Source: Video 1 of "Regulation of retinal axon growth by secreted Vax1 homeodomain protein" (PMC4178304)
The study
The authors ask how Vax1, a homeodomain protein made along the optic pathway but not transcribed in the retina, affects the axons of mouse retinal ganglion cells. They use explant cultures, purified proteins and mutant embryos.

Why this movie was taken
A retinal explant from an E13.5 mouse embryo was cultured for 24 h, then filmed every 15 min on an inverted microscope. According to a figure legend, 6X-His peptide labelled with FITC (100 ng/ml) was added to the medium after 180 min of recording; the label "+6X-His-FITC" marks the treatment. This peptide is the comparison for tagged Vax1 protein, filmed separately. The main panel is transmitted light (called phase contrast in the paper). The rectangle at lower right is probably the FITC fluorescence inset, and the red arrowhead the area magnified in it, as in the related figure. The clock runs from 00:00 to 14:15, apparently h:min. Scale bar 100 µm.

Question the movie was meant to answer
Do axons from the explant change in length with the labelled peptide present, and does FITC signal appear in them?

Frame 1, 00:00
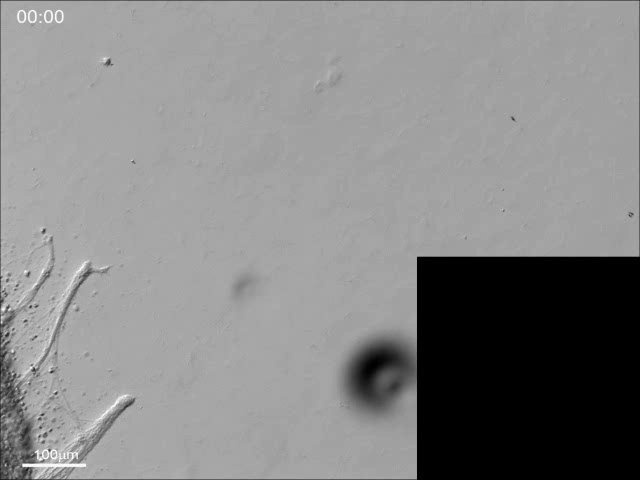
Retinal ganglion cells in this E13.5 explant have already sent axons out of the tissue edge and into the culture. At this age in the embryo, these neurons are extending axons toward the optic nerve and chiasm. Each axon is driven by a growth cone, where actin-based protrusion and adhesion pull the tip forward while microtubules, membrane and newly made protein extend the shaft behind it.

Here the axons travel mostly as fascicles, reaching roughly 200 µm from the dense explant. One is about 15–20 µm across and the widest broadens from about 25 µm near its tip to about 40 µm near the explant, far too wide for single axons, so many probably adhere side by side. One fascicle ends bluntly, another gives off a short side process at its tip, perhaps a leading axon with its growth cone, and a third narrows into a thin, looped end. Fine strands, probably a few axons each, run between the bundles. Small round bodies around the explant are probably shed cells or fragments.

Vax1 is made by cells along the optic pathway rather than transcribed in the retina, so the study asks whether axons respond to it from outside. This culture tests the comparison: whether the His tag and FITC alone enter axons or alter growth. No peptide is present yet, and the probable FITC inset is dark, so the coming three hours give the baseline, with open space ahead of the tips.

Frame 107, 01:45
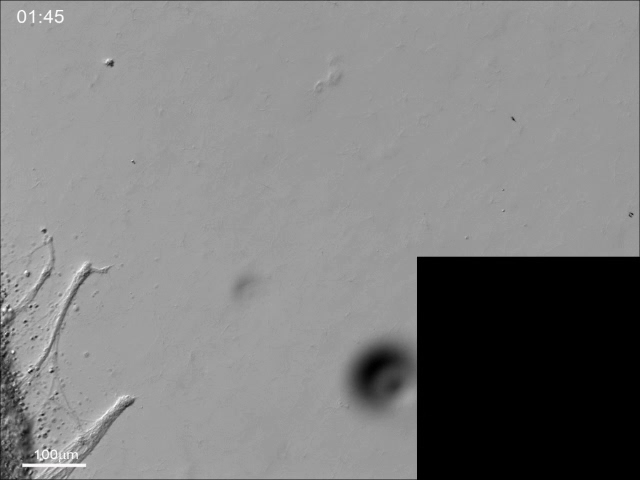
The axons neither lengthen nor retract measurably in this part of the baseline: over 105 minutes, the visible fascicle tips stay within about a micrometre of where they began. Mouse retinal axons from slightly older animals have been measured at about 40 µm per hour in culture [PMC6716951], so these growth cones are probably paused, with protrusion at the tip not being converted into net advance. Weak adhesion or limited growth-promoting signals could explain this. Stress from filming is less likely to be enough, because a fascicle in the companion Vax1 explant advances about 9 µm per hour before any protein is added. Cells at the explant's margin shift slightly between time points while the fascicles hold still, so the tissue itself is not frozen.

The fascicles keep their thickness without beading or pulling back, which argues against rapid degeneration. The side process ends in a few fine spikes resembling filopodia, so it is probably a growth cone, but it makes no headway. Growth was therefore already stalled before the peptide arrives, so a later lack of extension could not by itself be blamed on the peptide. The inset also shows one very faint speck at 00:15, before any FITC is present, so not every dot in it need be peptide.

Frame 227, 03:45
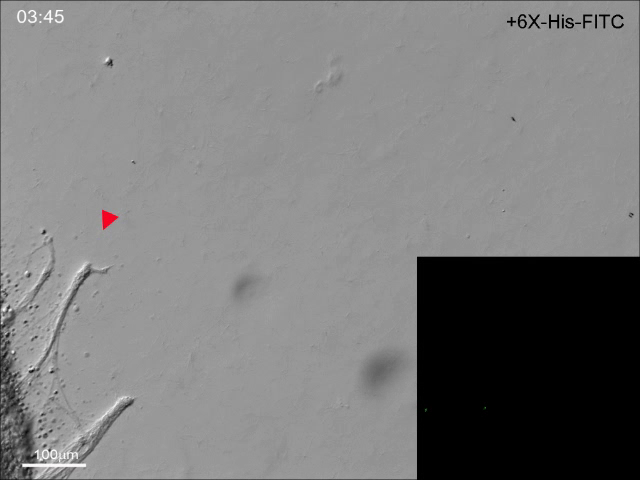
The axons neither grow nor retract as the treatment begins. Their fascicle tips and the side process hold position through the end of the three-hour baseline and the first 45 minutes with peptide, so adding it causes no rapid collapse or burst of extension. That is too short to exclude a slower effect on growth.

FITC signal does not fill or outline an axon. Two tiny puncta appear 15 minutes after addition and are brighter at 03:45, while the rest of the inset stays dark. In the companion movie, tagged Vax1 already outlines an axon at 03:45, so this kind of inset can show axonal signal by then, although the stated dose there is higher. Nothing in this inset reports how much peptide reached the tissue, so weak uptake could fall below the display threshold. The puncta may be peptide stuck to debris or the matrix, small aggregates, or a little taken up in endosomes. One lies where a much fainter speck showed at 00:15, before any peptide, so it could partly be an autofluorescent particle. Homeodomains can enter cells through a motif in their third helix [PMC10083169], which the His tag lacks, so little entry would be expected here.

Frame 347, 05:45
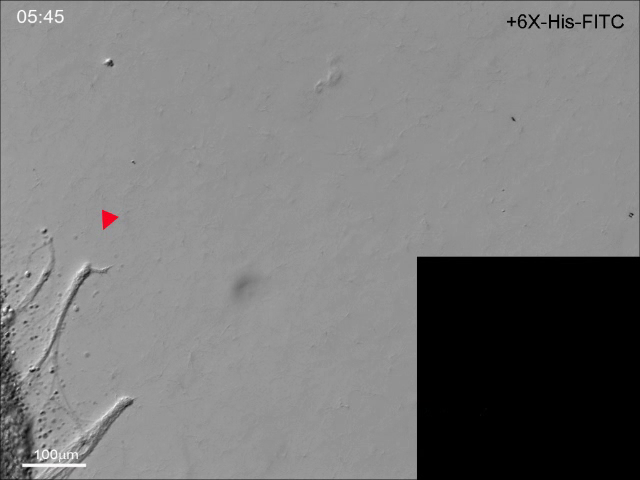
The retinal axons remain stalled 2 h 45 min into treatment: fascicle tips and the side process have not measurably advanced or withdrawn since 03:45. The fascicles keep their outline and place, so the tag and dye cause no visible collapse or degeneration, but axons that had already paused are a poor test of whether the peptide could slow growth.

The axons also build up no detectable FITC signal. The two puncta persist at 04:00, are almost gone at 04:15, return at the same places at 04:30, then fade over the next hour to barely detectable traces by 05:30–05:45. Steady uptake should add signal over time, so this flicker and net loss weaken the idea that the puncta marked the start of internalisation. The return at 04:30 shows that the sources had not detached at 04:15; the slower fade that follows could be bleaching, loss of loosely held peptide or a change in what the display can detect. Fluorescein also dims in acid, so slight uptake into acidic endosomes followed by quenching remains possible.

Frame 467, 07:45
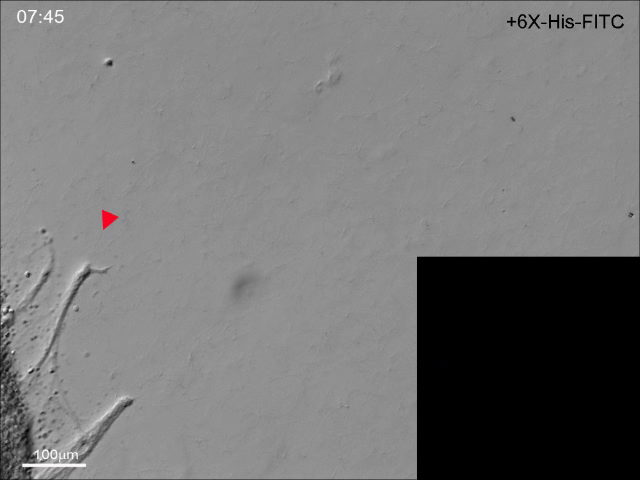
The retinal axons remain stalled but in place 4 h 45 min after peptide addition: fascicle tips and the side process neither advance nor withdraw, and the shafts keep their outline. The tag and dye therefore cause no visible delayed retraction, although the paused axons still cannot show whether growth would be slowed.

No FITC signal accumulates in an axon. After a trace at 06:00, puncta return clearly at 06:30. One is at the site lit since 03:15, and an isolated one appears at a new place. Both persist to 07:30, when the older site is the brightest signal so far, yet within 15 minutes the inset is dark. Signal that rises to a peak and then vanishes everywhere at once is hard to explain by uptake or loss in separate endosomes. It suggests a field-wide change in fluorescence detection or display, although the fascicles show no matching jump in focus. Endosomes in axons are often carried along microtubules over minutes, so signal recurring at fixed spots fits peptide or particles stuck to debris or matrix better than transported cargo, though stationary endosomes exist. Uptake too weak to display is still possible.

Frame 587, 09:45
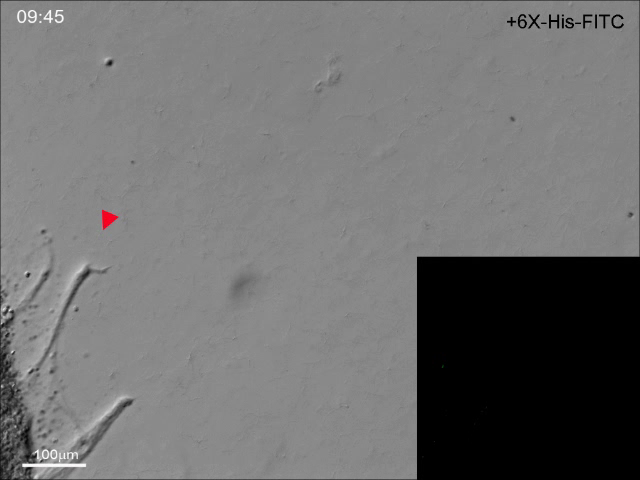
The retinal axons remain stalled 6 h 45 min after peptide addition: the fascicle tips and side process hold position, with no gross retraction or detachment. The bundles are drifting out of focus, so fine surface changes such as early beading are becoming harder to exclude.

FITC still neither fills nor outlines an axon. Puncta reappear at 08:00 and come and go at fixed places through 09:45, with a near-complete gap at 09:30 and no sustained rise. Several lie in a short oblique row whose far end is the site lit since 03:15, so they could sit along an axon or fine strand, on its surface or in stationary endosomes within it. This keeps debris or matrix from being a secure answer, since the inset shows no axon outline to decide. The isolated punctum and the row also brighten at different times, so a single change affecting the whole field is not enough; noise around the display threshold could contribute. Either way, any association with the axons is sparse and not visibly accumulating.

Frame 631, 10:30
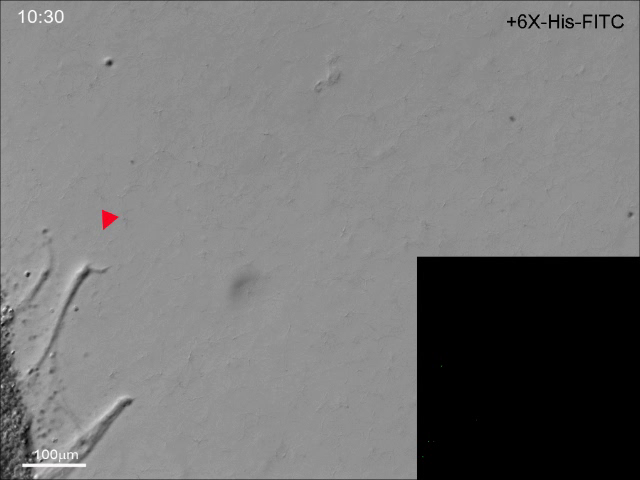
The retinal axons remain stalled 7 h 30 min after peptide addition. The fascicle tips and side process hold position, so growth has not resumed and there is no gross retraction. The bundles are now too blurred to judge early beading.

The axons also show no build-up of FITC. The isolated punctum weakens at 10:00, then returns brightly at 10:15 and 10:30 within a tiny distance of its old place, while the oblique row weakens. At 10:30 another dot, faint at the same spot since 08:00, becomes about as bright as the isolated one. These sources trade brightness at fixed places without directed movement, so they do not support cargo carried along an axon, though stationary endosomes or surface-bound peptide remain possible.

Growth cones generally take in some medium by endocytosis. At 100 ng/ml, roughly 0.1 µM for so small a peptide, uptake without a receptor to concentrate it would probably stay below this display's threshold. The mostly dark inset therefore argues against strong accumulation, not against all entry.

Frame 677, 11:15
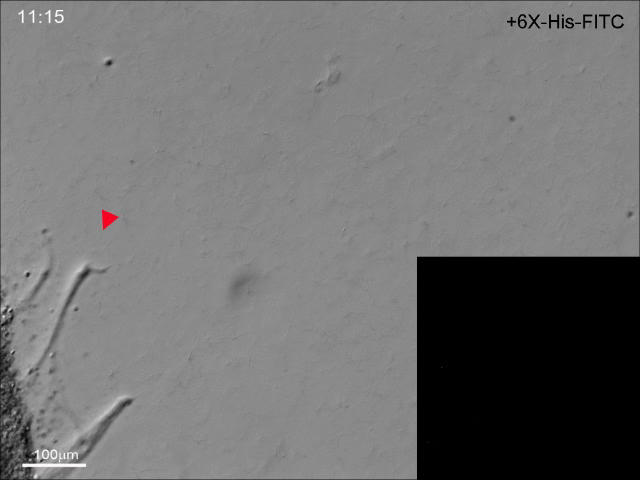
The retinal axons still neither grow nor retract 8 h 15 min after peptide addition, and the fascicle tips and side process have not measurably moved. Living axons can hold a fixed length when adhesion and microtubule support balance the actomyosin tension that would pull them back, so this is probably a sustained pause. More than 11 hours without visible advance leaves that insecure: a steady outline does not prove that growth cones are active. Dying axons in other cultures usually bead and fragment, though often only after many hours, and the bundles are now about half as sharp as at their clearest, so early beading could be missed.

FITC still does not build up in the axons. The isolated punctum stays bright at 10:45, almost disappears by 11:00, and returns more faintly at the same place by 11:15, while the remaining trace of the oblique row fades. With no net gain or directed movement, this continues the earlier flicker and adds no evidence of uptake.

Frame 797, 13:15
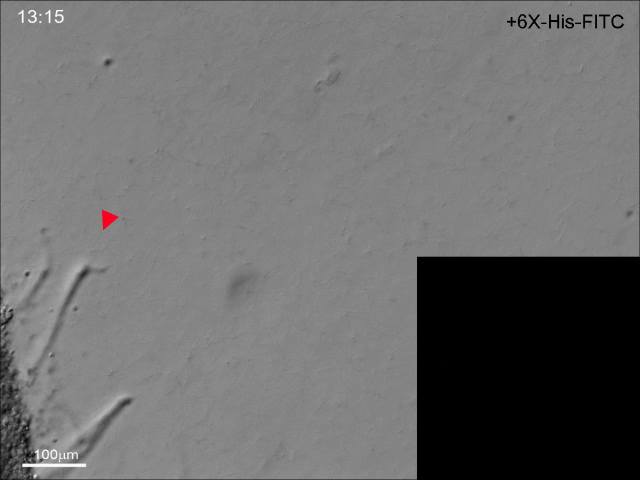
The retinal axons remain stalled 10 h 15 min after peptide addition: the fascicle tips and side process hold position, so the tag and dye neither restart growth nor trigger gross retraction. Beading can no longer be judged, because the bundles are far out of focus. In the companion Vax1 movie, axons were already advancing before the protein came. The two explants therefore differ in baseline as well as treatment, and one paused control cannot settle what tagged Vax1 adds.

The axons still accumulate no detectable FITC. The isolated punctum and a barely visible oblique trace are present through 11:45, but both are gone by 12:00. Only the punctum returns, at the same place and in the single time point at 12:45, before the inset goes dark again by 13:00. Return to a fixed spot after such a gap fits a stationary source near the detection limit, such as surface-bound peptide or an immobile endosome, better than repeated uptake and transport. The puncta fade while the bundles defocus, so their loss need not mean that peptide has left.

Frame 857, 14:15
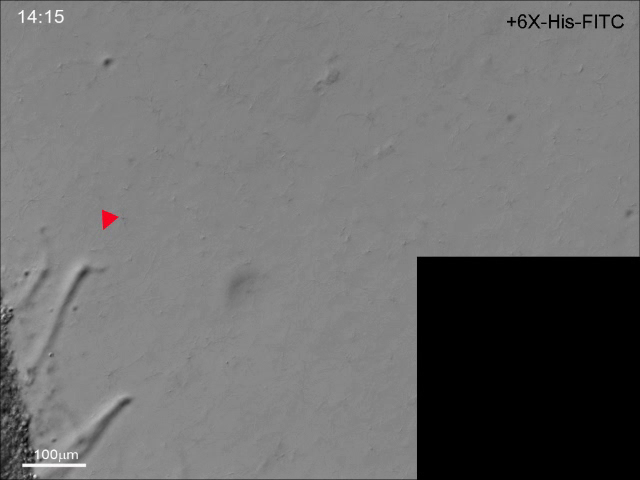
The retinal axons in the visible fascicles end the recording as they began, neither longer nor shorter. After 11 h 15 min with the peptide, the tips and side process hold position, so the tag and dye cause no gross collapse. Because these axons had stalled before treatment, the movie still cannot rule out that the peptide would slow active growth. The bundles have lost about 70% of their sharpness, so the fate of fine axons and of the roots at the explant cannot be judged.

FITC also fails to accumulate: the inset stays dark from 13:15 to 14:15, without even the recurring punctum. Sparse binding or weak, quenched uptake remains possible, and with the bundles out of focus this late darkness is weaker evidence than the lack of an axon outline in the first hours.

The arrowhead's point lies about 60 µm from the nearest fascicle tip. In the companion Vax1 movie, the magnified area lies just to the explant side of the arrowhead and contains the labelled axon. If the same layout holds here, the inset covers the outer part of the fascicle with the side process, which then showed no axon-shaped signal.

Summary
Retinal ganglion cell axons lengthen when growth-cone actin protrusion and adhesion produce forward traction and microtubules advance behind it. A fascicle can also hold its length when adhesion and microtubule support balance its contractile tension. By 00:00 this explant had extended thick bundles, probably fascicles of many adhering axons, up to roughly 200 µm. Their growth was already stalled: the main tips did not measurably advance from 00:00 to 03:00, and they held the same places to 14:15, after 11 h 15 min with peptide. The tag and dye provoked no gross collapse. From about 04:00 the bundles drift steadily out of focus, losing about 70% of their sharpness, so late beading or loss of fine axons cannot be judged.

FITC never filled or outlined an axon. Sparse puncta appeared 15 minutes after addition and flickered at fixed places, brightest at 07:30 and last seen at 12:45. They could be surface-bound peptide, immobile endosomes or autofluorescent particles; one site showed a faint speck at 00:15, before any peptide. The dark inset after 13:00 coincides with the defocus and is weak evidence.

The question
Partly. The main fascicles do not change length with the peptide present. Because they had stalled before treatment, this shows no growth stimulation or gross retraction, but cannot show whether the peptide would slow active growth. The comparison is also unequal: in the companion Vax1 movie one fascicle advanced about 9 µm per hour before the protein came, and an axon later lengthened by more than 100 µm. Thin axons are not resolved well enough to measure.

No axon-shaped FITC signal appears, whereas the companion inset outlines an axon with tagged Vax1 by 03:45, at a higher stated dose. This argues against strong uptake, but not against weak uptake. The arrowhead's point lies about 60 µm from the nearest fascicle tip. In the companion movie the magnified area lies just to the explant side of the arrowhead; the same layout here would include the outer part of the fascicle with the side process, but this inset has too little signal to confirm it.

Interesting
1. The fascicles stall yet keep their main tips in place for over 14 hours, while cells at the explant margin still shift slightly in the early hours. This could be a paused state with balanced tension, or a loss of growth capacity. I am confident of the stall, not its cause. Faster, high-magnification imaging of actin and microtubules with a viability dye, followed by fresh laminin or a growth factor, would separate these.

2. Bundles, thin strands and many round bodies blur together while the faint texture ahead of them keeps its detail. The axons therefore probably lie at a different depth from that surface, holding to one another more than to it, which would favour thick fascicles and could limit traction. The apparent fading of the thin, looped bundle needs no axon loss. My confidence is moderate on depth, low on traction. Focus stacks with a sparse membrane label would test it.

3. FITC puncta recur at fixed sites, and several form an oblique row at 08:00–09:45. With the companion's layout the row would fall roughly 15 µm beside the main fascicle, among thin strands. It might mark a thin axon carrying surface-bound peptide or stationary endosomes; debris or display noise could also explain it. Sudden dark time points, as at 07:45, come without a matching jump in transmitted-light focus, so part of the flicker is probably in detection. My confidence is low. An axon label, an endosome marker, a surface wash or quencher and cell-free dishes would distinguish them.

